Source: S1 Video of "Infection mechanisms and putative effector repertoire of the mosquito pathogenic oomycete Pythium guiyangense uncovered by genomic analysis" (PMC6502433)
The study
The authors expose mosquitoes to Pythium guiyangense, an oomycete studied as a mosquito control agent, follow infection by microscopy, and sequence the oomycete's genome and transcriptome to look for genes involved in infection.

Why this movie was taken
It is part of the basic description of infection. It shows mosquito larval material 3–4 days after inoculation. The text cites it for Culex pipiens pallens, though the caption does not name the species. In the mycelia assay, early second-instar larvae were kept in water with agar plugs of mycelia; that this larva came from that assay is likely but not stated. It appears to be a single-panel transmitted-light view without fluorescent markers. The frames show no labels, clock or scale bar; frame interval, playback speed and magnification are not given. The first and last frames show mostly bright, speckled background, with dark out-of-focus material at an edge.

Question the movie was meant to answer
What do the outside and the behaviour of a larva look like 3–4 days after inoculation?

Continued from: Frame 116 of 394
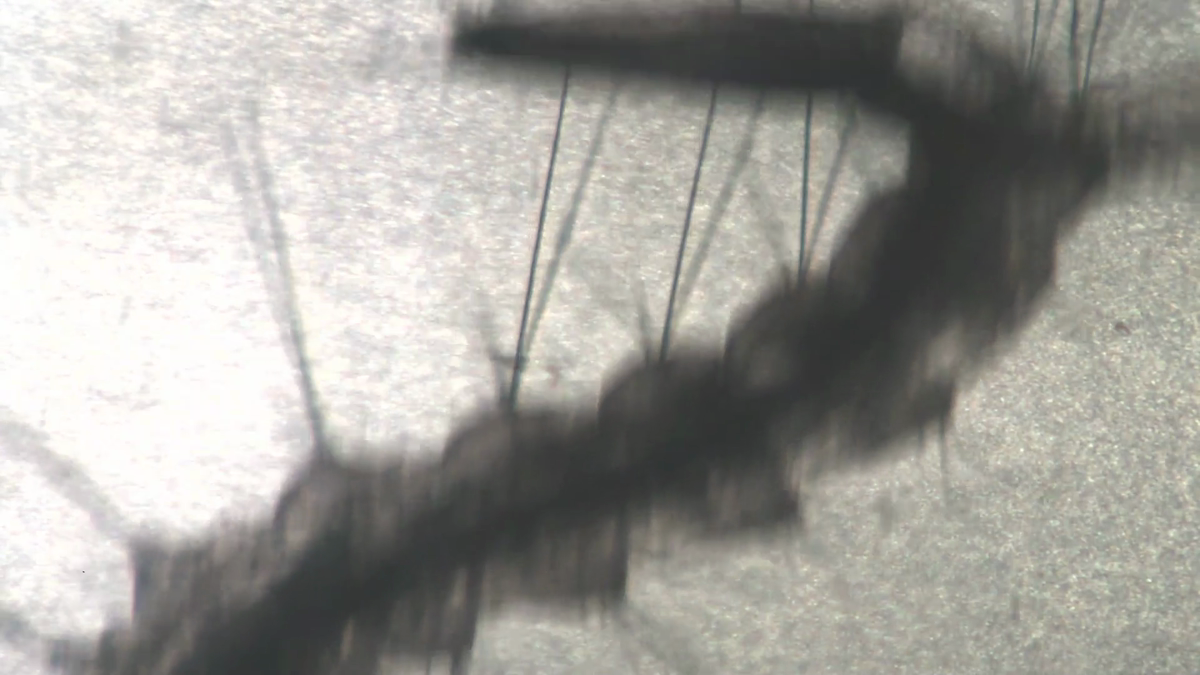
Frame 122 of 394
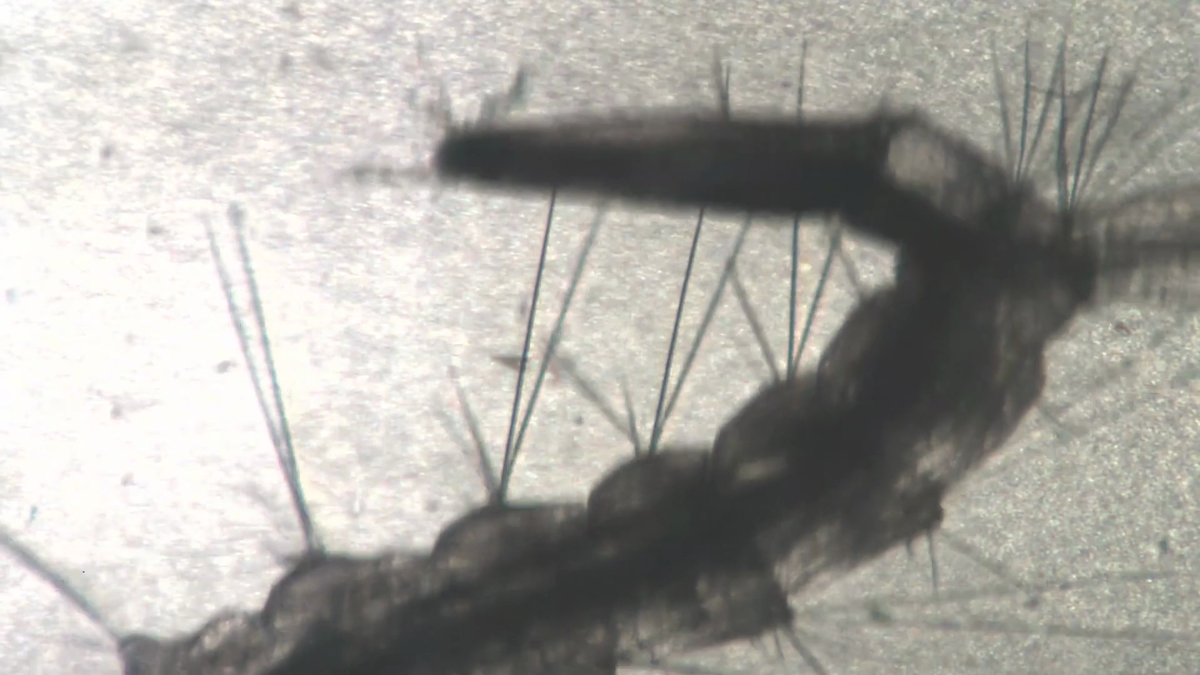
The larva's tail end now comes to rest and can be read in more detail. Beyond the bend, bristles fan out beside a pale, banded strip that extends away from the siphon, which supports the strip being the anal segment or its bundled brush. In life these terminal setae help with swimming. At the siphon's base a translucent patch interrupts the dark wall, probably thin, unsclerotised cuticle at the joint.

The siphon tip carries small, irregular projections. They could be valve lobes or short setae, clinging debris, or a few hyphae; they are too indistinct to call overgrowth.

The larva's displacement slows, with its setae, body and a nearby particle travelling together. The siphon appears to settle slightly closer to the abdomen, but image distortion during the faster motion could explain so small a change, so it is not evidence of muscle activity. The sharper setae remain rooted in pairs or tufts, without a surrounding hyphal mat.

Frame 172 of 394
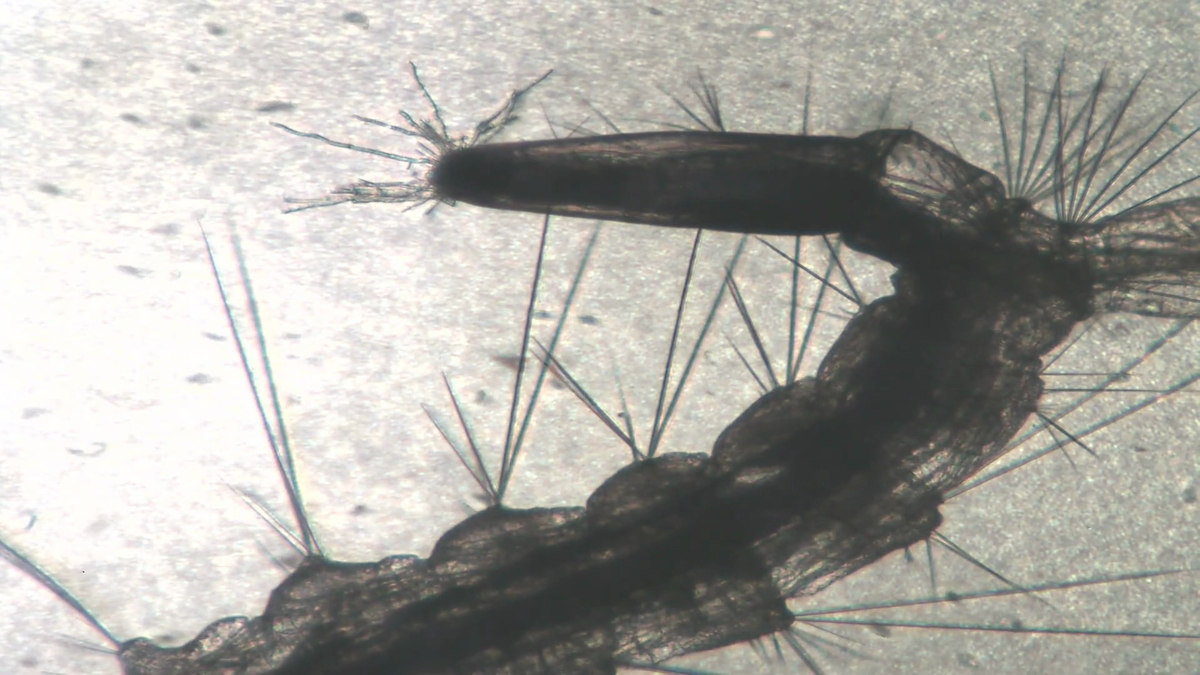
The larva is alive: something inside its motionless abdomen pulses rhythmically. From about frame 130 onward the body wall, siphon and setal sockets hold one pose, but tissue beside the gut cord shifts briefly and returns every 13–14 frames, with pulses near frames 140, 153 and 167 at two places along the abdomen almost together. This is probably the heart, the dorsal vessel, tugging at neighbouring tissue. In mosquito larvae it pumps haemolymph only toward the head (PMC5027632). Gut contractions are the main alternative, though such even timing favours the heart. The stillness is therefore rest or loss of skeletal movement, not death.

The siphon tip gives the strongest sign so far of external oomycete growth. Thin, kinked filaments radiate from it, some bearing side projections or granular material, quite unlike the straight, tapering setae on the abdomen. They are probably hyphae, and they look too long and irregular for valve lobes, though fouled valve setae or attached microbes remain possible. Another *Pythium* grew most heavily on the siphon and head of mosquito larvae (PMC10971675). They cluster at the opening to the tracheae, which could be an exit from colonised tissue or an entry route; a still tuft cannot show which. No elongation is visible.

Small particles drift around the larva in the water; they cannot be identified as zoospores.

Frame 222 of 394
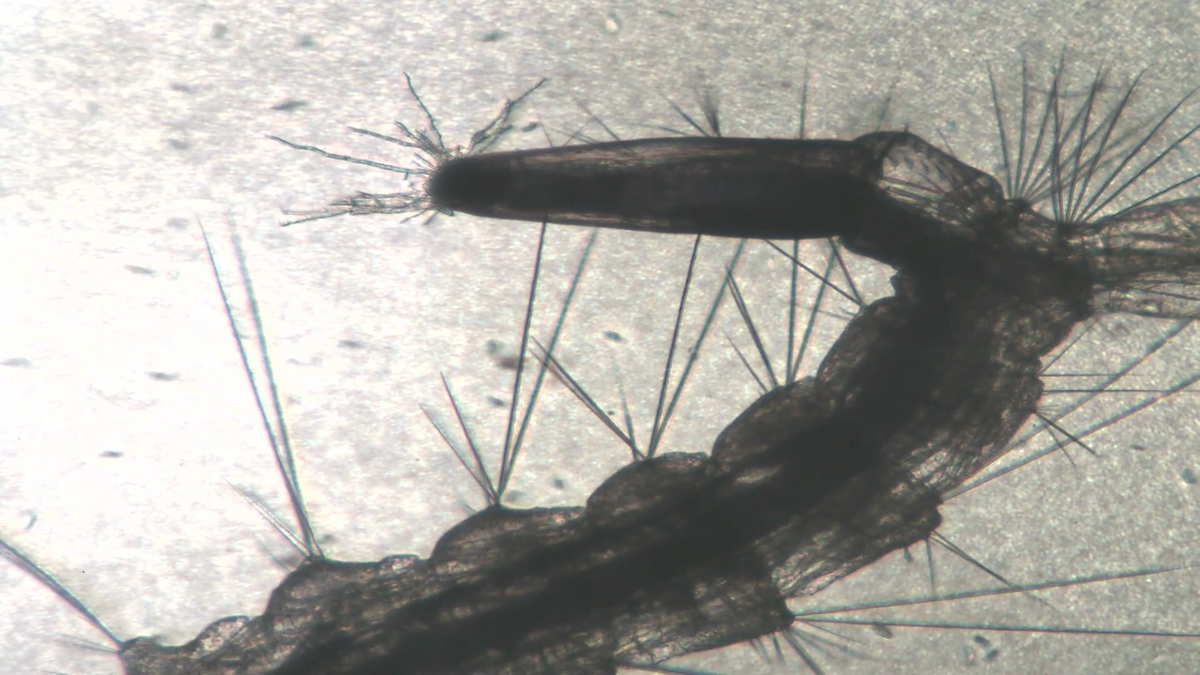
The larva's heart, or whatever organ gives the internal pulse, keeps beating evenly while the abdomen stays still. Pulses come near frames 181, 194, 208 and 222, 13–14 frames apart, inside a body wall whose setal sockets barely move. A living larva that neither swims nor bends may be resting, or may have lost the use of its body muscles; this view cannot separate them.

The siphon sinks very slowly toward the body. The tip moves by about one fortieth of the siphon's length while its base moves far less, so the tube is hinging at its pale, flexible joint. The drift is steady and never reverses, unlike the quick pull and release expected of a twitch. Slow tone in the muscles at the joint could do this, as could the siphon's own settling or gentle water movement.

The kinked filaments ride with the tip and keep their spacing, so they are firmly attached there. They do not visibly lengthen, so this supports anchored hyphae without excluding fouled setae.

Some neighbouring particles drift on diverging paths. Currents at different depths or motile microbes could do this; nothing identifies them as zoospores.

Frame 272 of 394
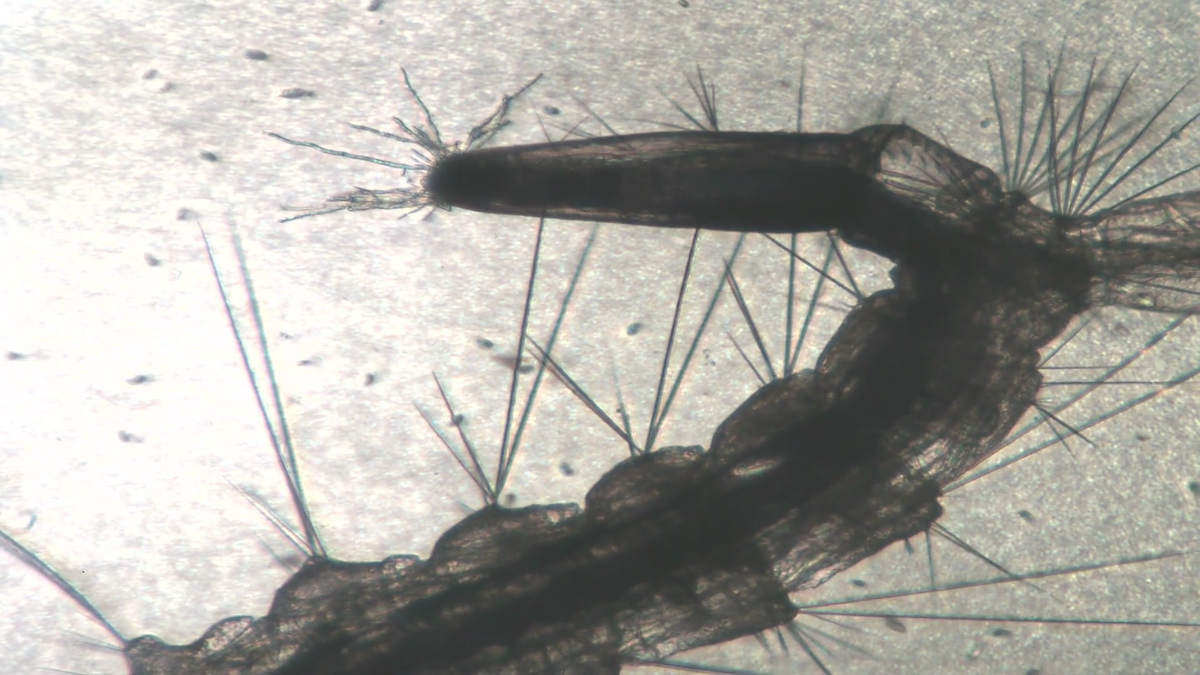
The larva's abdomen begins to curl slowly while its internal pulse slows. The setal sockets along the side facing the siphon draw together by nearly 2%, mostly after about frame 240, and the tail end lifts by less than a tenth of the siphon's width. The opposite side shortens much less, so the body is bending toward the siphon rather than creeping as one piece. A slow contraction of the muscles on that flank would do this, but water or the mount pressing on a relaxed body could too.

The pulse, probably the heart, comes near frames 235, 250 and 269, so the gap widens from 13 to 15 and then 19 frames. The change coincides with the curling. A shared nervous or mechanical cause is a guess, but an uneven interval is what a living pacemaker can give.

The kinked filaments at the tip keep their lengths, angles and branches, so the probable hyphae neither grow nor shed visibly in this span. That fits slow apical growth over a short view as well as a halted colony.

An oval particle between siphon and abdomen drifts slowly while changing its tilt, as a passively tumbling body would; nearby specks stay put or follow other paths. None shows the sustained swimming expected of a motile zoospore.

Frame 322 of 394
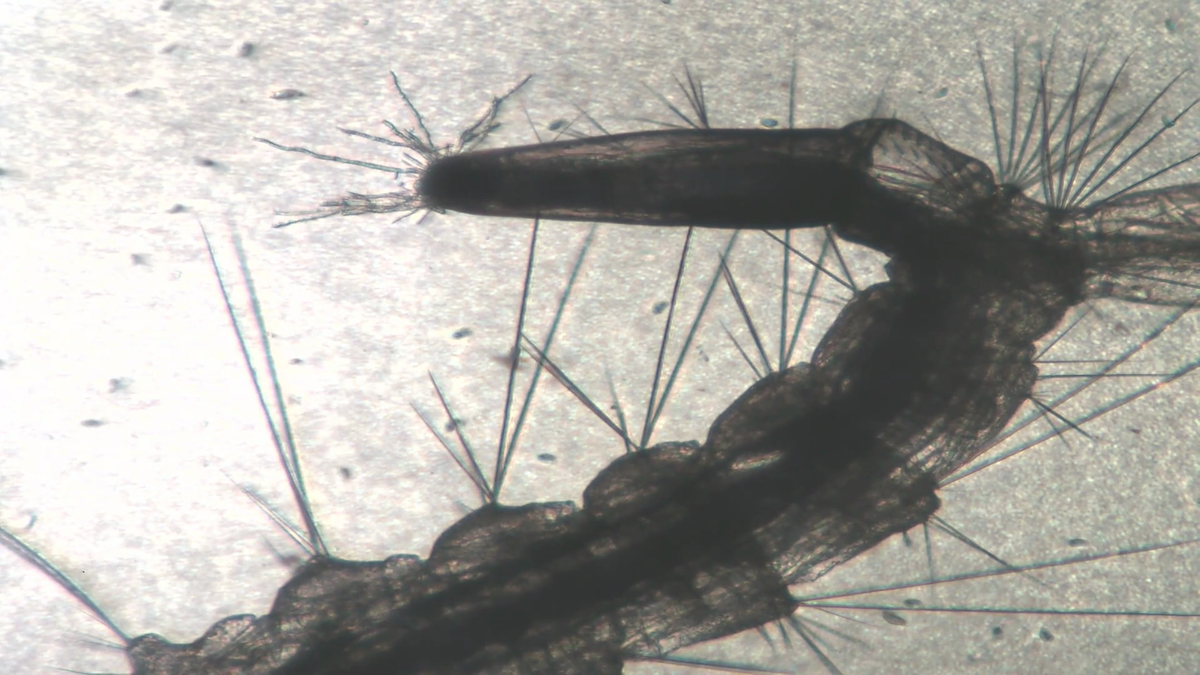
The larva's tail end jerks once, abruptly, and the internal pulse recovers its pace. Between frames 286 and 290 the siphon, anal segment and terminal setae swing together by just under one degree about the mid-abdomen, briefly blurring the terminal fan, while setal sockets nearer the thorax hardly move. The abdomen is left slightly more curled and stays so. A small muscle twitch could do this. However, free particles well away from the tail shift a similar distance in the same few frames, so a pulse of water pushing the tail is at least as likely; movement by the unseen front of the body or by the mount could have set it off.

The pulse, probably the heart, comes near frames 288, 302 and 317. The gap, still 19 frames at the first of these, returns to 14–15, and tissue in the posterior segments now moves more clearly with each beat. The larva is alive, but skeletal movement remains slight or absent.

The kinked filaments ride with the siphon tip and keep their branching pattern, so these probable hyphae are well anchored but show no measurable growth. Nearby oval particles drift and tilt, consistent with passive tumbling rather than zoospore swimming.

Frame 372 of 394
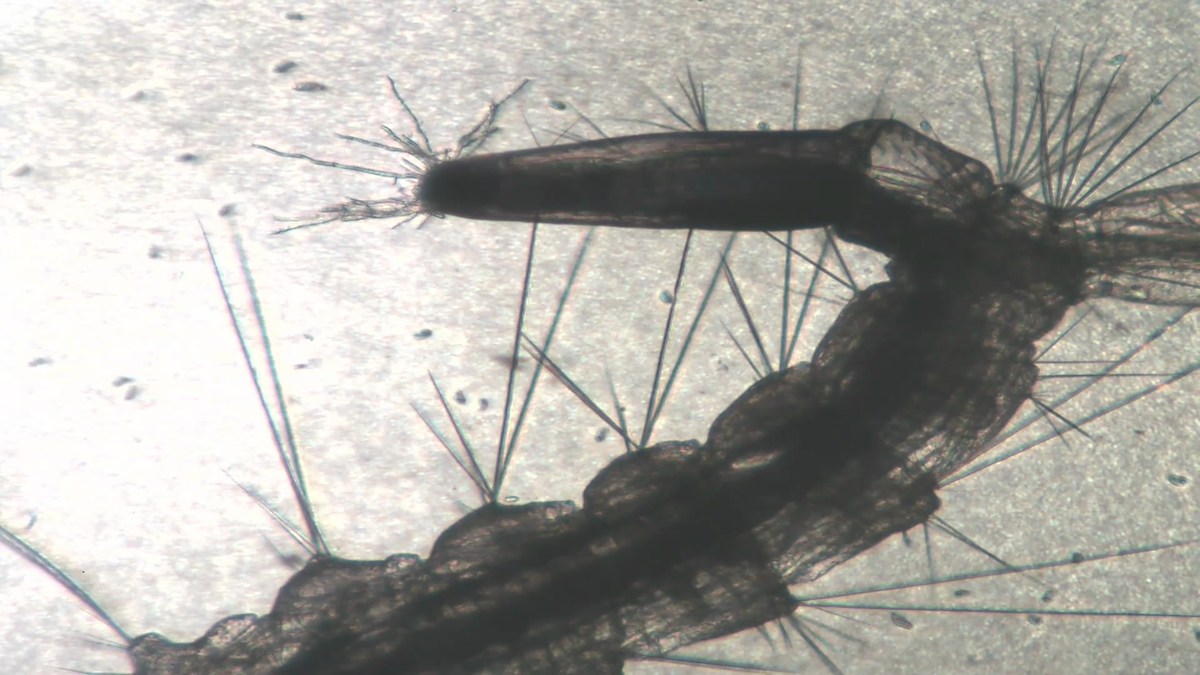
The larva's internal pulse continues at a steady 13–15 frames per beat, near frames 331, 344 and 358, while its outer body is almost motionless. Posterior tissue beside the gut moves out slowly and snaps back on each cycle, a repeated, organised contraction that only living muscle would give; it is probably the heart. Rest or failure of the body muscles can explain the outward stillness, but death cannot.

The siphon tip settles toward the abdomen by only about one hundredth of the siphon's length, while the setal sockets and scalloped body wall nearly hold their places. So small a creep at the flexible joint could be passive or slow muscle tone.

The kinked filaments follow the siphon tip with the same branches, lengths and spacing. They are firmly attached, and still probably hyphae, but show no measurable growth or release of spores.

Between siphon and abdomen, two neighbouring oval particles move in opposite directions across the body axis and end up side by side, while another drifts slowly along the siphon toward its tip end. Currents at different depths could do this; weak motility cannot be excluded, but none swims steadily like a typical zoospore.

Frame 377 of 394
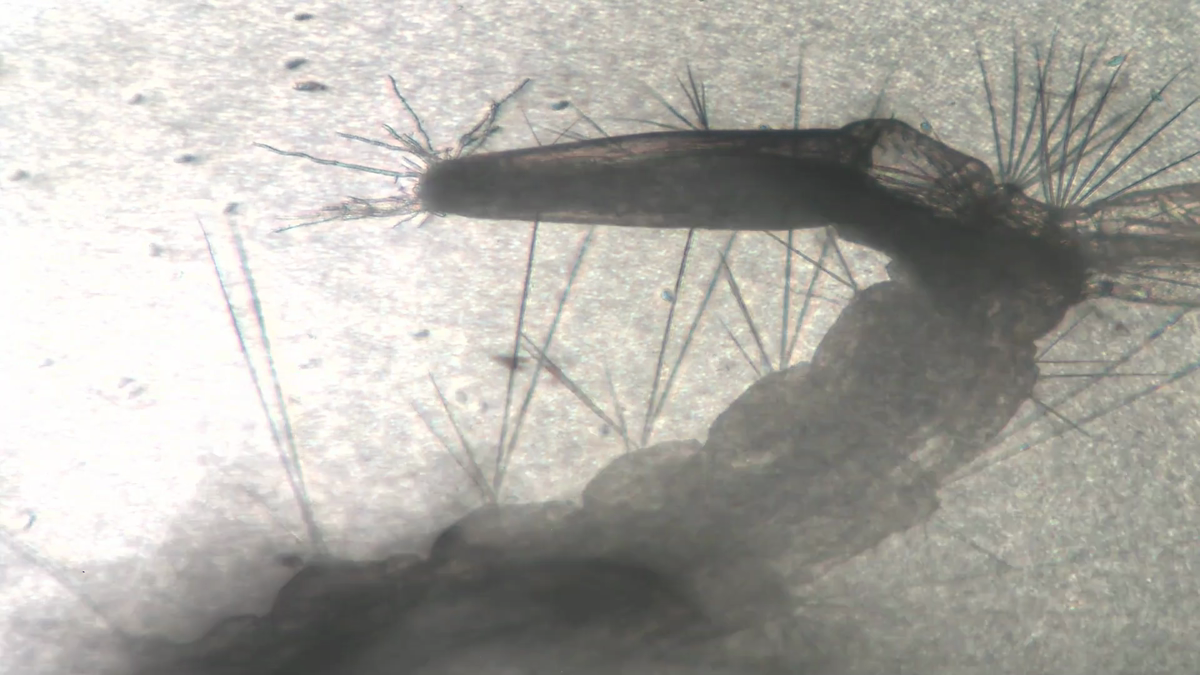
The larva breaks its long stillness, probably with a sudden flexion. Up to frame 376 the siphon, abdominal folds and setal sockets hold one pose and the internal pulse continues, with a beat near frame 373. Then, within frame 377, the abdomen turns ghostly and a blurred, dark arch appears over its anterior part, as if the body left its place partway through the exposure.

The fading is graded: the terminal setae and the particles beyond them are almost unchanged, whereas setae and particles beside the anterior abdomen have nearly gone. A camera reading the image line by line would record a real, abrupt event this way, whereas a fade between two clips would dim everything equally. The old outline is not drawn out into streaks as it was when the slide moved, which favours the larva's own rapid movement. A knock to the mount is still possible.

The paling is not tissue clearing, lysis or a burst of spores: the cuticle outline stays in place and nothing spills from a breach. The kinked filaments at the siphon tip, still probable hyphae, keep their branching and attachment, with no visible growth or release.

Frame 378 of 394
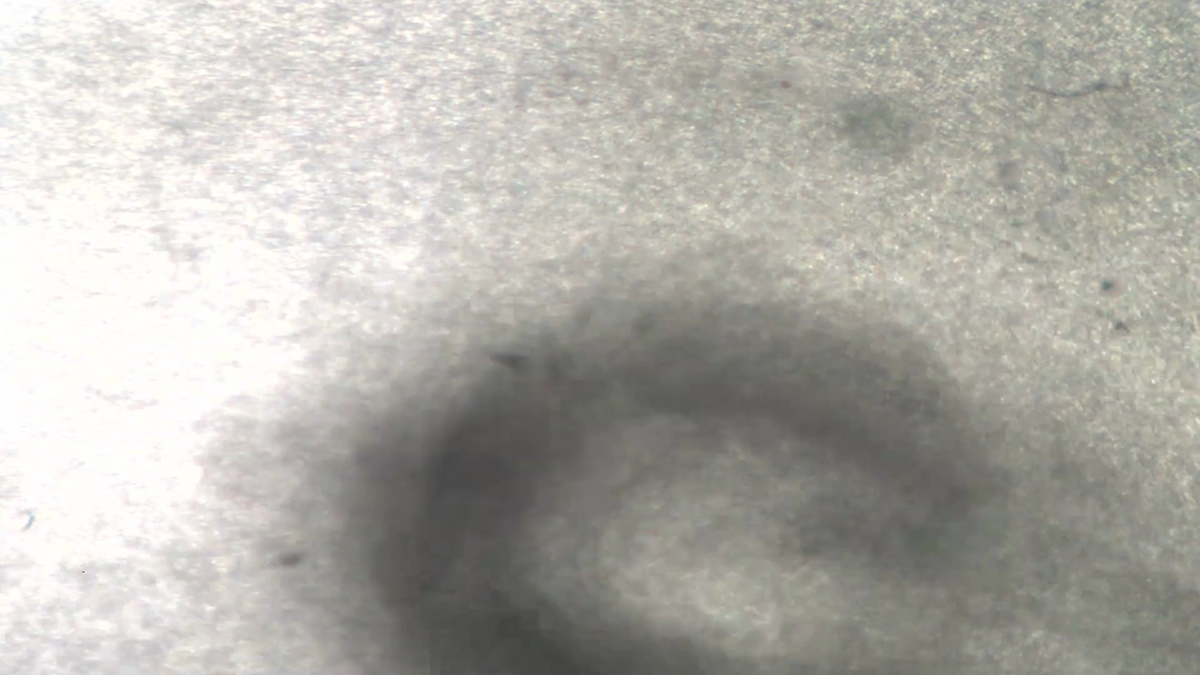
The larva has probably thrown its body into a tight curve. The sharp abdomen, siphon and tip filaments are gone within one frame, and a hook-shaped, heavily blurred dark body of similar breadth lies where the abdomen was. The arch that began to show over the anterior abdomen in frame 377 appears to have risen into this hook, which links the two shapes. Mosquito larvae swim by fast flexion of the whole body, and one frame is only about a fourteenth of the interval between this larva's internal pulses, so a flick could fit between two images without leaving a streaked trail.

The bend opens to the opposite side from the earlier siphon–abdomen angle, as expected of a strong reversal of curvature. The drifting particles have vanished too, so the water is probably stirred, though a shift of focus or a knock could also hide them. A different larva entering at that instant is less likely, but cannot be excluded.

The pale centre is probably the space enclosed by the bend, not cleared tissue. The blur hides setae, melanin and hyphae, so this frame says nothing more about infection.

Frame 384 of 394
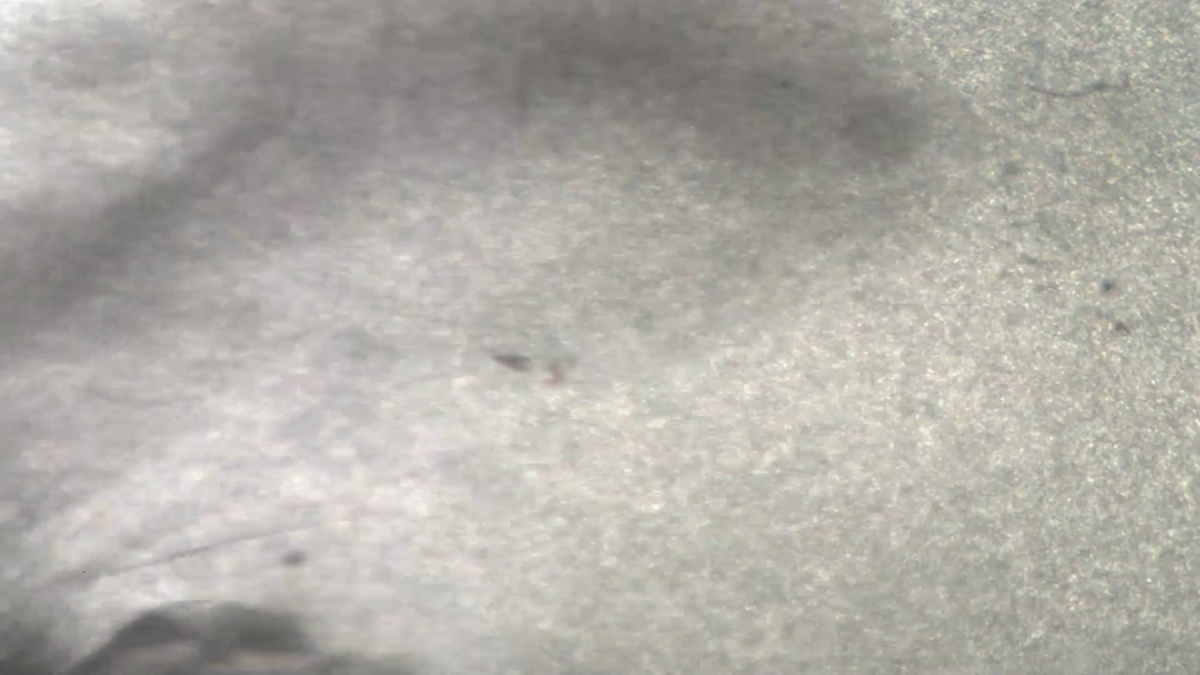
The larva is probably wriggling vigorously. The hooked body gives way to elongated shadows in frame 380, then to a compact dark mass, and by frame 384 to a broad, blurred arch. A limp body carried by the slide would keep its hook, whereas a larva swimming by alternately contracting its flanks would change shape this fast. The shapes do not connect from frame to frame, so several larvae passing through a moving, refocusing view remain an alternative.

The simplest account is that the larva that lay still with a steady internal pulse has now burst into movement. That would mean its nerves and body muscles still work and that its stillness was rest rather than paralysis. Its identity cannot be followed through the blur, so this stays probable rather than shown.

A rounded, sharper edge, probably cuticle, now enters beside a thin straight line. That line is probably a seta, unlike the kinked filaments at the siphon tip, though its base is not visible.

